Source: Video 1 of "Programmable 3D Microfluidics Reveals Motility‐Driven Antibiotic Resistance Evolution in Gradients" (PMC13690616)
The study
The authors load motile bacteria into one reservoir of a PDMS chip and antibiotic into another, open a migration channel joining them so that a stable gradient forms, and follow single cells under the microscope. Cells that reach the antibiotic reservoir can be retrieved and tested for growth and resistance.

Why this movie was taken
To follow the paths of individual cells in a 10MIC GEN gradient (gentamicin at 10 times the minimum inhibitory concentration, about 5 mg/L, in the antibiotic reservoir). The cells are E. coli MG1655 expressing RFP, seen by fluorescence as white dots on black. The magenta and yellow lines appear to be trajectories of selected cells; the key to the colours is not given. Single panel, probably at the observation window where channel and antibiotic reservoir meet, but neither is labelled and the gradient direction is not marked. Focus is on the glass. The printed clock runs 00:00 to 09:58, units not stated, probably min:s. Scale bar 100 µm; field about 824 µm wide.

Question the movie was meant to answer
How do individual cells move within the antibiotic gradient over time?

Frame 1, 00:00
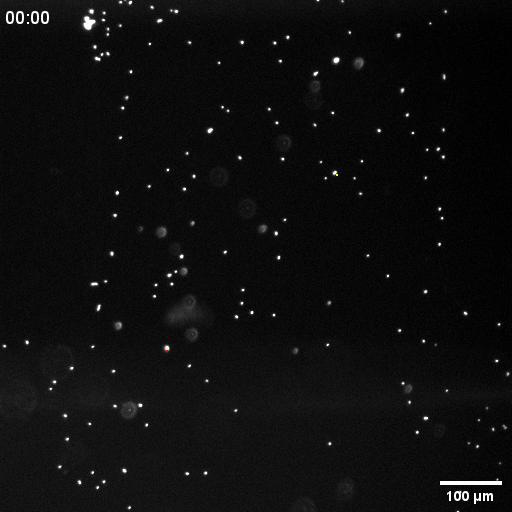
The system is a population of single *E. coli* cells meeting a gentamicin gradient. Each cell normally swims with a bundle of rotating flagella, alternating straight runs with brief tumbles that reorient it. Receptors bias the tumbling along gradients of attractants and repellents. No dedicated gentamicin receptor is known, but the redox sensor Aer makes *E. coli* avoid a related aminoglycoside, kanamycin, after a delay, by sensing oxidative stress (PMC13059710), so indirect avoidance is possible. Gentamicin enters using the proton motive force, the same energy source that turns the flagellar motors, and binds the ribosome, causing mistranslation and eventually death. Swimming could therefore outlast the first drug damage, since existing flagella need no new protein to turn. The experiment asks whether cells keep exploring, turn back or stop as they meet the drug.

At the start, well over a hundred RFP-bearing cells are present, mostly separate and sharply focused, so they lie at or near the glass. Fainter discs and rings are probably cells higher in the fluid, showing that the population occupies depth. Loose rows along both sides may be cells gathered at side walls, where swimming *E. coli* often accumulate, and one tight clump may be aggregated or stuck. RFP shows where cells are, not whether they are alive, and one frame cannot separate swimmers from attached cells. Tracking has only begun, with marks on two cells but no paths yet.

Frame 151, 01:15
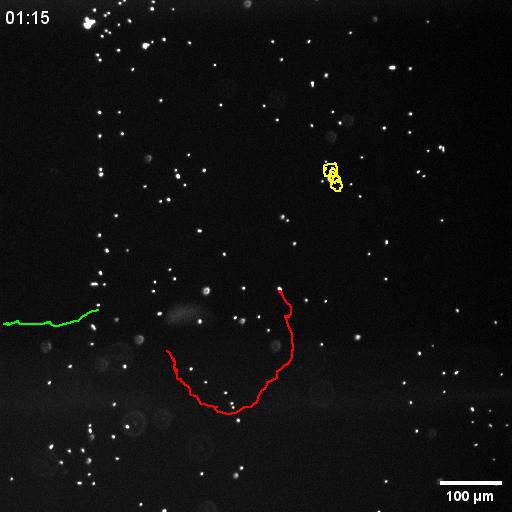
Cells are actively swimming, but in different ways, so gentamicin has not stopped motility in the cells followed. One cell sweeps a wide arc, about 400 µm in all, at roughly 5 µm/s if the clock is min:s. Another keeps making loops about 20 µm across that barely shift. A third swims at about 12 µm/s, first straight along a wall of the wider chamber for about 100 µm and then around the rounded corner where that wall bends into the left row. Swimmers outline both rows as continuous lines and none enters the space behind them, so the rows mark the side walls of a channel opening into the chamber, and this cell is entering the channel from it. Swimming *E. coli* commonly follow walls this way. The differing paths argue against bulk flow.

The first two turn the same way, as do most sharply focused neighbours that curve tightly. Near a surface, *E. coli* normally circles because its body and flagellar bundle counter-rotate against wall drag, so hydrodynamic steering at the glass probably shapes these paths. Low speed could reflect that drag, cell-to-cell variation or drug effects; no drug-free comparison is shown.

The clump and several single cells hold position, so they are probably attached. Turnover in the left row fits swimmers running along the wall. Without the gradient direction, the turns cannot be called avoidance.

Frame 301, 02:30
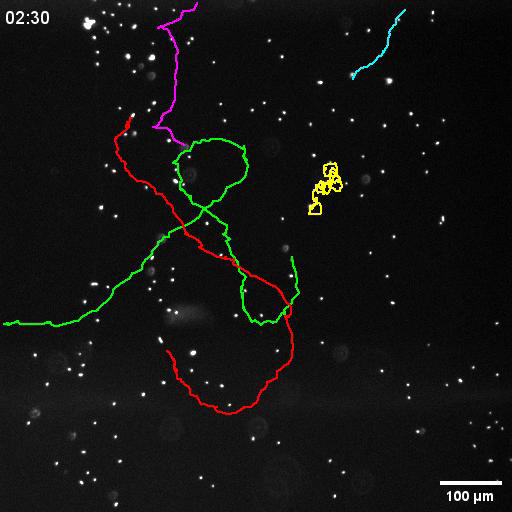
The followed cells still explore, with no common heading, so nothing yet shows collective retreat from gentamicin. The cell that followed the chamber wall leaves it at the corner and swims on into the channel, about 950 µm at roughly 13 µm/s. It closes a loop 120 µm across, then doubles back into a second turn. The arc-swimming cell keeps near 5 µm/s as it moves from the mouth up the channel. These steady speeds argue against rapid loss of motor power, though the local dose is unknown.

Both loops curl the same way while the cell is mostly in sharp focus, supporting surface steering. The slower cell, however, straightens and finally bends the opposite way while still sharply focused, so steering is not its only control; a tumble or small change in distance from the glass may contribute. A new cell enters from the far end of the channel at about 13 µm/s with two abrupt corners, probably tumbles, whereas another newcomer curves in smoothly at about 5 µm/s. The tight circler drifts some 50 µm.

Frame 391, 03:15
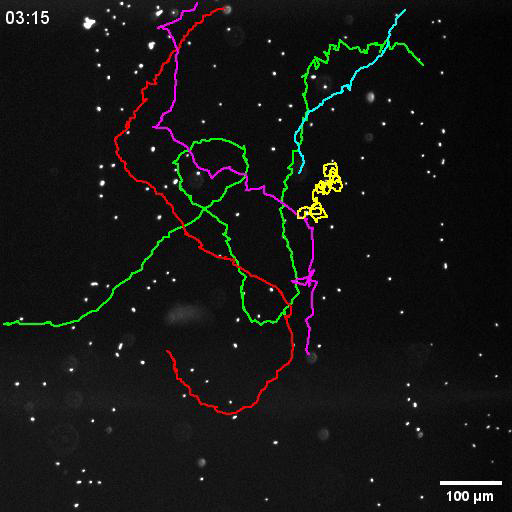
The followed cells keep swimming through the gradient without a shared heading or any general loss of speed. The cell that made the large loops now runs about 300–350 µm up the channel at 11–13 µm/s, then turns and advances in a zigzag. Two neighbours cross the same region the opposite way, one at a similar speed and one at only about 5 µm/s. Local dose alone therefore cannot explain the slow class; differences in cell motors, drug history or depth are more likely.

The abruptly turning cell stalls for about 7 s, its track jumping back and forth, then resumes at about 13 µm/s. It is a faint, wide disc there, well off the glass, so tracking errors probably explain much of the jumping, although repeated tumbles could contribute. Its recovery argues against motor failure. The tight circler still loops, drifting roughly 20 µm.

The large-loop cell has blurred too and now bends the opposite way to its earlier sharp-focus loops. Leaving the glass probably removed the surface steering that shaped those loops; defocus may also exaggerate the zigzag.

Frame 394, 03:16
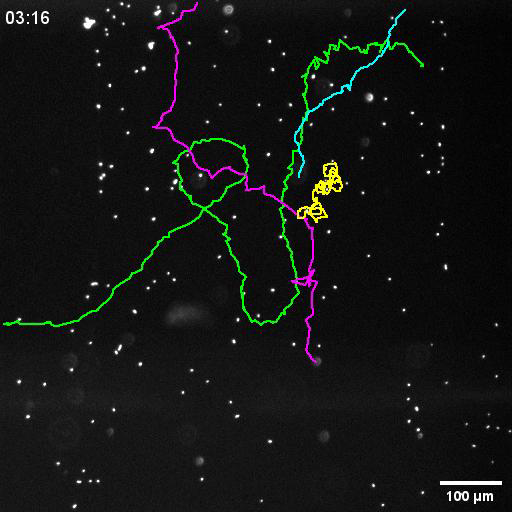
The cell that stalled earlier is coming down to the glass: over about a second it sharpens from a ringed disc toward a compact spot while advancing roughly 10 µm and veering by about 45°. The turn could be a small tumble or the surface beginning to steer it, and the swim supports its recovery. The other followed cells keep swimming, and one finished path drops out.

The vanished path belonged to the slow, wide-arc swimmer. A blurred, RFP-bearing cell still sits where that path ended, near the field's edge, so tracking probably stopped there rather than the cell dying or losing its RFP. Its completed path covered about 1 mm at an average of roughly 5 µm/s, suggesting that slow swimming was a lasting trait of this cell, perhaps from weaker motors or a poorer bundle, rather than progressive gentamicin damage.

Among sharply focused neighbours, the clump holds position while several single cells shift by a few micrometres in differing directions, again arguing against bulk flow. One second cannot show a response to the drug gradient.

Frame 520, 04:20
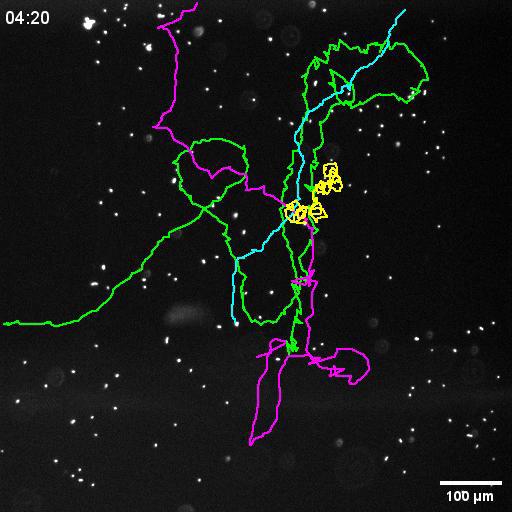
The followed swimmers now retrace ground they already covered, a search without net progress in one direction and with no sign yet of gentamicin draining their motors. The large-loop cell turns back and runs some 400 µm beside its outward route at roughly 12 µm/s, then jitters in a small patch. The cell that stalled earlier curls round a loop, swims about 150 µm away, reverses almost completely and returns, still averaging about 11 µm/s. Such a sharp reversal is possible after a tumble, though *E. coli* tumbles usually turn cells less. Opposite headings over the same stretch give no evidence of drug avoidance.

The slow neighbour holds about 4–5 µm/s. It passes from a blurred disc into sharp focus around an abrupt turn, so it probably reached the glass, yet its speed barely changes. Depth, suggested earlier, therefore looks unlikely as the main cause of its slowness; weaker propulsion fits better.

The tight circler keeps looping, shifting only about 10–15 µm, so it may be confined near the surface.

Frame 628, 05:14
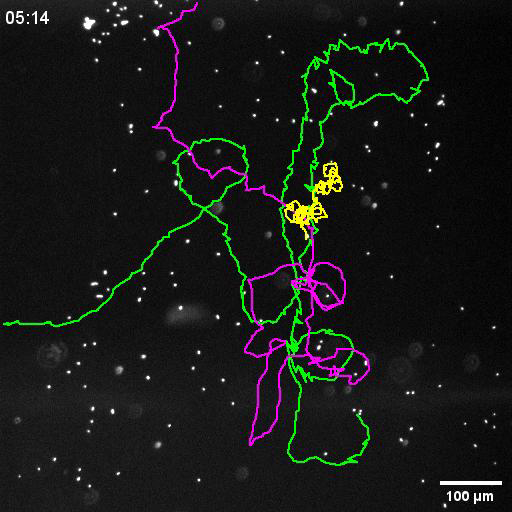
The swimmers have shifted from long runs to local looping, but motor power holds, so any gentamicin they have taken up has not yet visibly impaired propulsion. The large-loop cell leaves its jitter patch, closes a loop about 90–100 µm across and swims off into a second wide curve, averaging roughly 11–12 µm/s. The recovered cell turns back to where it had stalled and circles there in loops some 60 µm wide, at similar speed.

These two cells curl in opposite senses, and they differ in depth. The large-loop cell is back in sharp focus and turns the way most cells at the glass do. The recovered cell is a blurred disc throughout, well off the glass. *E. coli* circles clockwise when viewed from the liquid side of a surface (PMC13078776), so a cell at the opposite surface would turn the other way in this view; the recovered cell may be circling under the channel ceiling, though tumbles in open fluid remain possible. Returning to the same place could be chance; nothing shows that it marks a drug boundary.

The slow cell keeps about 4–5 µm/s until its path drops out well inside the field; a blurred cell nearby hints that it left focus. The tight circler slips about 20–25 µm, mostly in the last seconds, weakening the idea of lasting confinement.

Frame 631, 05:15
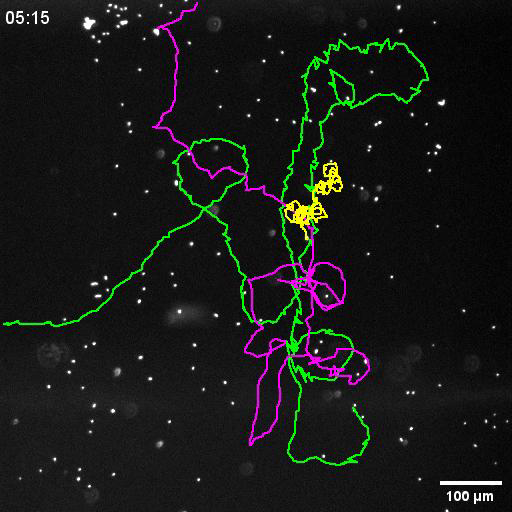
The followed swimmers keep their propulsion, and over one second the drug gradient produces no detectable change. The recovered cell leaves its circling patch on a straight heading away from the loops, so its return to that spot was probably temporary rather than a sign of being held at a drug boundary. Its path lengthens by about 25 µm, but the faint, blurred cell at its tip moves only about 10 µm, so the tracker probably caught up with a cell off the glass; this is not a sprint. Such lag could also account for some of the earlier jitter credited to tumbling.

The large-loop cell continues its curve by some 14 µm, close to its earlier pace, while the tight circler makes no clear advance. Around them, sharp and blurred neighbours shift several micrometres in differing directions as the clump stays put, again favouring individual motion over flow.

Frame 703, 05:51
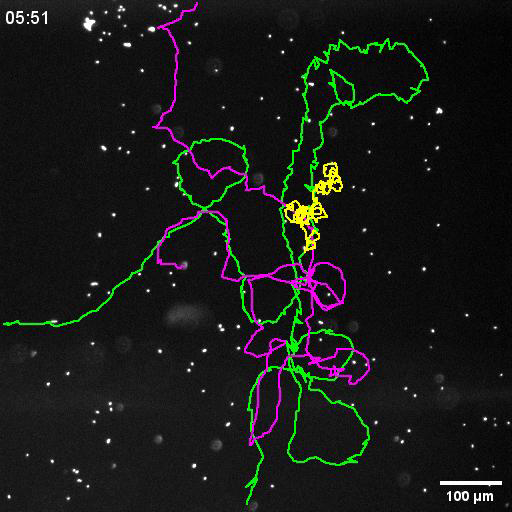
The two fast swimmers still have effective propulsion and now travel farther, so local looping was a passing phase rather than a sign of trapping or gentamicin damage. The recovered cell leaves its circling patch, turns sharply and comes down to the glass: it sharpens from a blurred disc to a compact spot, then bends through a broad arc. It covers about 390 µm in 36 s, near 11 µm/s on average. Progress slows at the sharp turn and in the last seconds, when the cell blurs again, perhaps through tumbling, lift-off or tracker lag, but it regains speed after the first slowdown.

The large-loop cell closes its second wide curve and heads toward the field's edge, also near 11 µm/s. Once at the glass, the recovered cell curls in that cell's sense, opposite to its own earlier circling off the glass. A switch of sense as the cell changes depth fits surface steering and argues against a fixed asymmetry of its bundle.

The tight circler adds small loops and creeps only about 20 µm, probably still surface-steered. Headings remain too individual to show drug avoidance.

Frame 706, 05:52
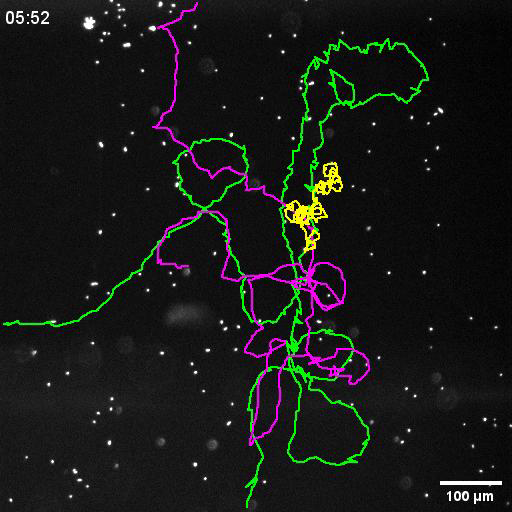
The followed cells keep their motor power through this second, and nothing in their motion points to a gentamicin effect. The recovered cell, which had slowed, now moves about 12 µm and turns aside from its last heading, so its slowing was probably a pause for reorientation, such as a tumble. Its blurred body lies beyond its drawn path, which grew only about 7 µm, so the tracker again lags and some of the earlier slowing may be exaggerated.

The large-loop cell's path gains only about 4 µm, and a blurred cell beside its tip barely shifts. It may be pausing near the field's edge, but one second is too short to call this impairment. The tight circler makes no clear advance.

Most blurred neighbours shift by several micrometres in differing directions while some sharp cells hold still, again favouring swimming over flow. The clump stays put but looks rounder, perhaps because tethered cells pivot or loosely held cells rearrange.

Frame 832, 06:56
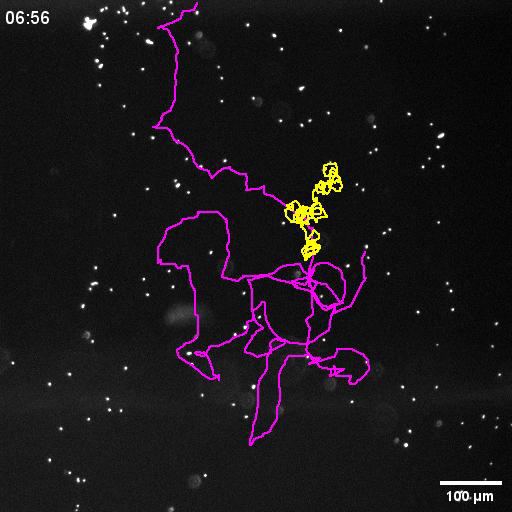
The one fast swimmer still being followed keeps exploring at full pace, so gentamicin has not visibly weakened its propulsion. This is the cell that once stalled and recovered. It covers roughly 750 µm in 64 s, about 12 µm/s, slows only slightly while doubling back and jittering briefly, then recovers. Flagella already built, powered by a maintained proton motive force, could sustain this even if drug had begun to disturb protein synthesis.

A sharply focused cell now usually sits at its path tip, where a blurred disc was before, so it has probably come down near the glass. There it makes abrupt corners, including a near-reversal that fits a tumble, and later a smooth arc about 120 µm across that could reflect surface steering. It ends heading back past its old circling patch, giving no sign of drug avoidance.

The large-loop cell's path drops out; having reached the edge, it probably swam out of view. The tight circler piles loops almost in place, slipping about 15 µm.

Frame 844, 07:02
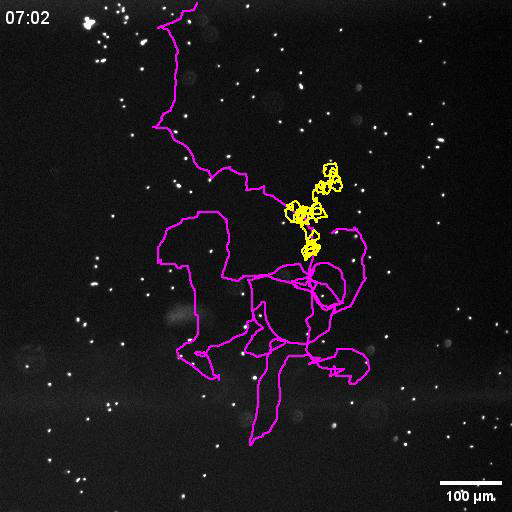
The fast swimmer still being followed keeps its pace in the gradient, so its motors still show no sign of failing energy supply. It adds about 75 µm in 6 s, roughly 12 µm/s, as it bends through more than a right angle back toward the tight circler.

The turn has the same sense as its preceding 120 µm arc, and the cell stays sharply focused. That strengthens surface steering as the main cause, without needing a tumble or drug avoidance.

An untracked swimmer shows how cells reach the glass: it goes from a blurred disc to a compact spot while travelling about 65 µm away from the followed cell, at roughly 11 µm/s. Vigorous swimming therefore isn't limited to the selected cells. Another neighbour crosses beside the followed cell at about 8 µm/s, whereas a nearby cell barely moves, so flow isn't carrying them together. The tight circler makes no clear advance.

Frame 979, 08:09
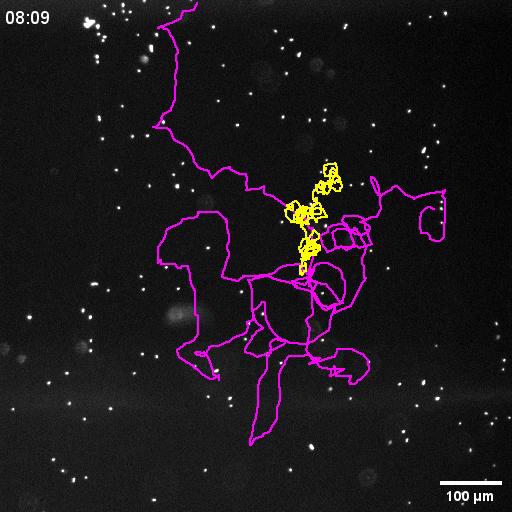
The fast swimmer keeps full propulsion, switches from surface circling to travelling, then meets a side wall of the channel. It covers roughly 750–800 µm in 67 s, 11–12 µm/s throughout, so gentamicin still has not visibly weakened its motors.

Sharply focused, it first makes several loops about 40–70 µm across in the same sense as its previous arc, supporting hydrodynamic steering at the glass. It then breaks away through a narrow hairpin and a zigzag, probably helped by tumbles. On reaching the right-hand row of cells it turns sharply and runs straight along it for about 75 µm toward the chamber, as swimmers do along solid walls, before curling inward, opposite to its earlier loops. The tight circler holds for most of the interval, then slips about 35 µm.

The geometry fits this contact: the two rows are straight, parallel lines about 560 µm apart that flare at the mouth, and the cell turns exactly on one of them.

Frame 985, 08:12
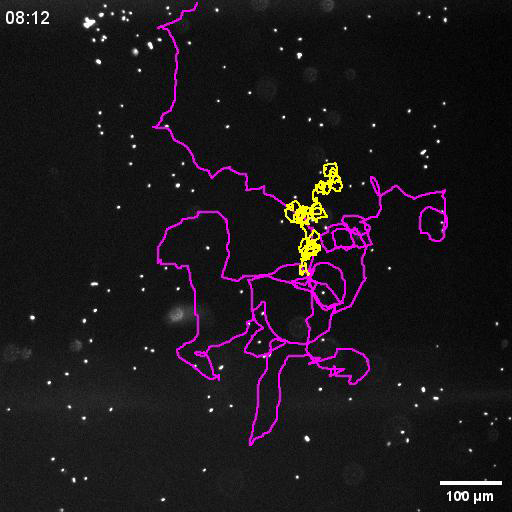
The fast swimmer still has working motors but doesn't keep following the apparent side wall. It completes its inward curl as a closed loop, roughly 40 by 55 µm, and returns to the right-hand row heading the same way along it as before. It adds about 30–45 µm in 3 s, near its usual 12 µm/s, although other cells in the row make its exact position uncertain. Turning in this sense carries the cell off the wall and then back around to it. Because its earlier loops turned the opposite way, the wall or a different surface probably now shapes the path; the swim need not be a response to gentamicin.

Near the left row, untracked cells move independently: two travel at about 8–9 µm/s, one straight and one curving, and a third farther inside at about 5 µm/s, while neighbours stay fixed. Swimming and probable attachment therefore coexist here, again without flow. The tight circler makes no clear advance.

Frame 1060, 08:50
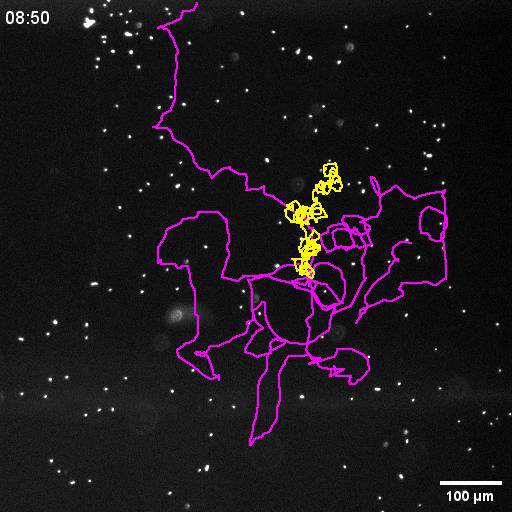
The fast swimmer still has enough proton motive force to drive its flagella, and now alternates between following the wall, leaving it and reversing. It runs straight for about 95 µm along the right-hand row, lengthening its straight wall track to about 140 µm and strengthening the case for a solid side wall there. It then turns inward through about a right angle. Its body blurs as it crosses the channel, so it probably left both wall and glass, perhaps through a tumble.

After about 170 µm it nearly reverses in a narrow hairpin, again possibly by tumbling, and runs back toward the wall, regaining sharp focus. It averages about 11–12 µm/s overall but only about 6–7 µm/s in the last seconds while bending. Earlier pauses were followed by recovery, so this is not yet evidence of gentamicin damage. Swimming away and then back does not look like drug avoidance.

The tight circler adds loops and shifts only about 10 µm, so motility persists without much exploration.

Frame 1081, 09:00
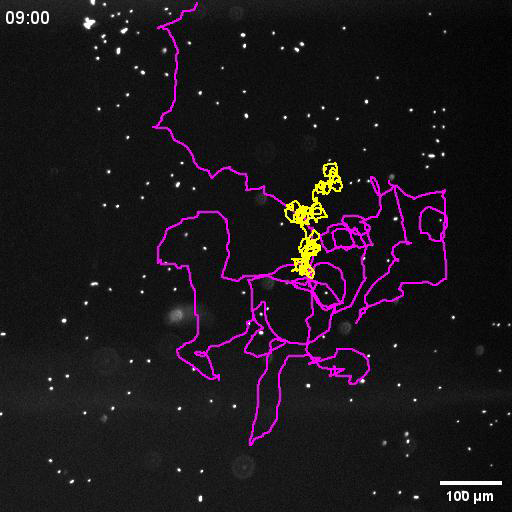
The fast swimmer still has a working proton motive force: its slowing was temporary, probably a tumble, and not gentamicin damage. Before reaching the right-hand wall, about 55 µm away, it turns through roughly a right angle. It then runs nearly straight for about 100 µm, roughly parallel to the wall and opposite to its earlier run along it, averaging about 11 µm/s over the interval. Its body becomes only slightly enlarged after the turn and blurs a little more by the end, so it has probably lifted just off the glass. A straight run there, after loops in sharp focus, fits weaker surface steering away from the glass, though one run is thin evidence.

A nearby untracked cell swims almost the opposite way, about 90 µm at 9 µm/s. It sharpens from a blurred disc to a compact spot, probably as it nears the glass, and its path begins to bend. Two such opposed runs fit neither flow nor a shared retreat from the drug. The tight circler keeps turning with no clear advance.

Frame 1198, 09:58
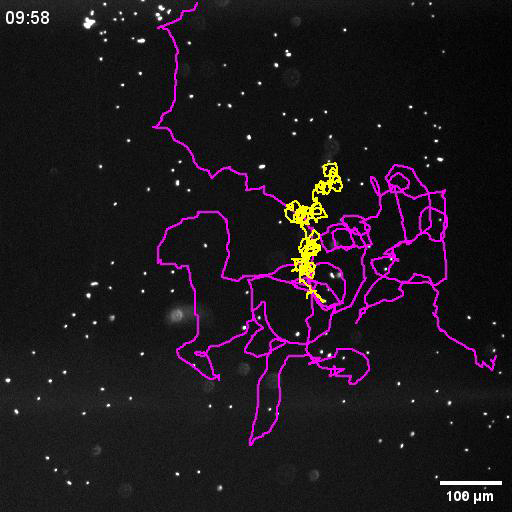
The fast swimmer keeps its motors running to the end, so roughly ten minutes in the gradient hasn't visibly drained the propulsion of cells still swimming here, though its local dose and viability remain unknown. It covers about 650–700 µm in 58 s, near 12 µm/s, through a 30 µm loop, a broad arc, a jitter patch, another loop and an outward run ending in a second jitter patch. It passes through the flared mouth, beyond the stretch it followed as a wall, into the wider chamber. If that is the antibiotic reservoir, the cell leaves the channel into drug instead of retreating up it.

The cell is slightly blurred before its first loop, sharp for most of it and blurred again after it, and both this loop and the broad arc turn opposite to its earlier loops at the glass. Sharp focus therefore does not guarantee the usual turning sense; tumbles, or a short distance from the glass too small to blur the cell, may override it.

The tight circler abandons its loops and shifts about 60 µm along a jerky path, perhaps leaving the glass, though several bright neighbours pass close by and could confuse tracking. The clump stays attached.

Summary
*E. coli* swims with proton-powered rotating flagella and reorients by tumbling, while nearby surfaces bend its path. Gentamicin enters using the same proton motive force and disrupts protein synthesis, but existing flagella could keep turning for some time. The field shows a channel about 560 µm wide opening through a flared mouth into a chamber; swimmers trace its walls from the first minute. Reading the clock as min:s, one large-loop cell entered around the corner of the mouth by 01:15 and sustained about 11–13 µm/s until it left the field near 05:52, while two others held only about 5 µm/s. Another fast cell stalled briefly off the glass before 03:15, recovered, circled and doubled back. By 08:09 it met a side wall, then followed it for about 140 µm. By 09:58 it had passed out of the mouth, still near 12 µm/s after roughly 5 mm of swimming. A tight circler shifted only about 200 µm overall. Sharply focused untracked swimmers moved at a typical 6 µm/s in every third of the movie, so the wider population did not slow either. Swimmers and stationary cells coexisted throughout, without shared flow. RFP reports position, not viability or ribosomal damage.

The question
The movie answers the question largely at the level of paths: cells wander individually, as the authors' title, random migration, implies. Some travel far in runs and wide arcs while one loops locally, as the frames at 03:16 and 05:51 show, and the longest-followed swimmer is still exploring at 08:09 and 09:58. Away from the walls, swimmers show almost no net drift along the channel (about 0.4 µm/s toward the chamber, barely above zero), so neither a collective retreat nor general motor failure is visible. The authors' companion movie of a reservoir at 100 times the MIC also shows *E. coli* still swimming in gentamicin. This movie cannot establish how gentamicin shapes the paths: gradient direction and local dose are unmarked, and no drug-free comparison is shown. Blur, tracker lag and possible identity swaps limit claims about tumbling. Neither survival nor resistance can be judged.

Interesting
1. The tight circler looped for over nine minutes but crept mostly toward the wider chamber end, shifting direction near the end. Rare tumbling plus surface steering could hold it locally, and its drift might reflect chance or a chemical bias; motionless neighbours make flow unlikely. Confidence is moderate for prolonged looping, low for bias. Track many circlers in 3D, with the gradient reversed or absent, and include non-chemotactic mutants.

2. Slow and fast swimmers crossed the same region, and one slow cell kept its speed while changing focus. This suggests lasting differences in motors or flagellar bundles rather than local dose alone. Confidence is moderate, because few cells were followed. Label flagella and measure speed and membrane potential before and during exposure.

3. Surfaces may steer the traffic. About four in five tight turns by sharply focused cells share one sense, and two fast cells turned mostly the other way while blurred, as expected if they then swam off the glass or under the ceiling. Along the right-hand wall, about 70% of swimmers' movements ran toward the chamber; the opposite wall showed no clear bias. Chiral swimming at side walls is known to guide *E. coli* in narrow lanes (PMC13078776). Confidence is high for wall contact, moderate for shared handedness, low for guidance. Image depth directly, and compare both walls and several channel widths without drug.

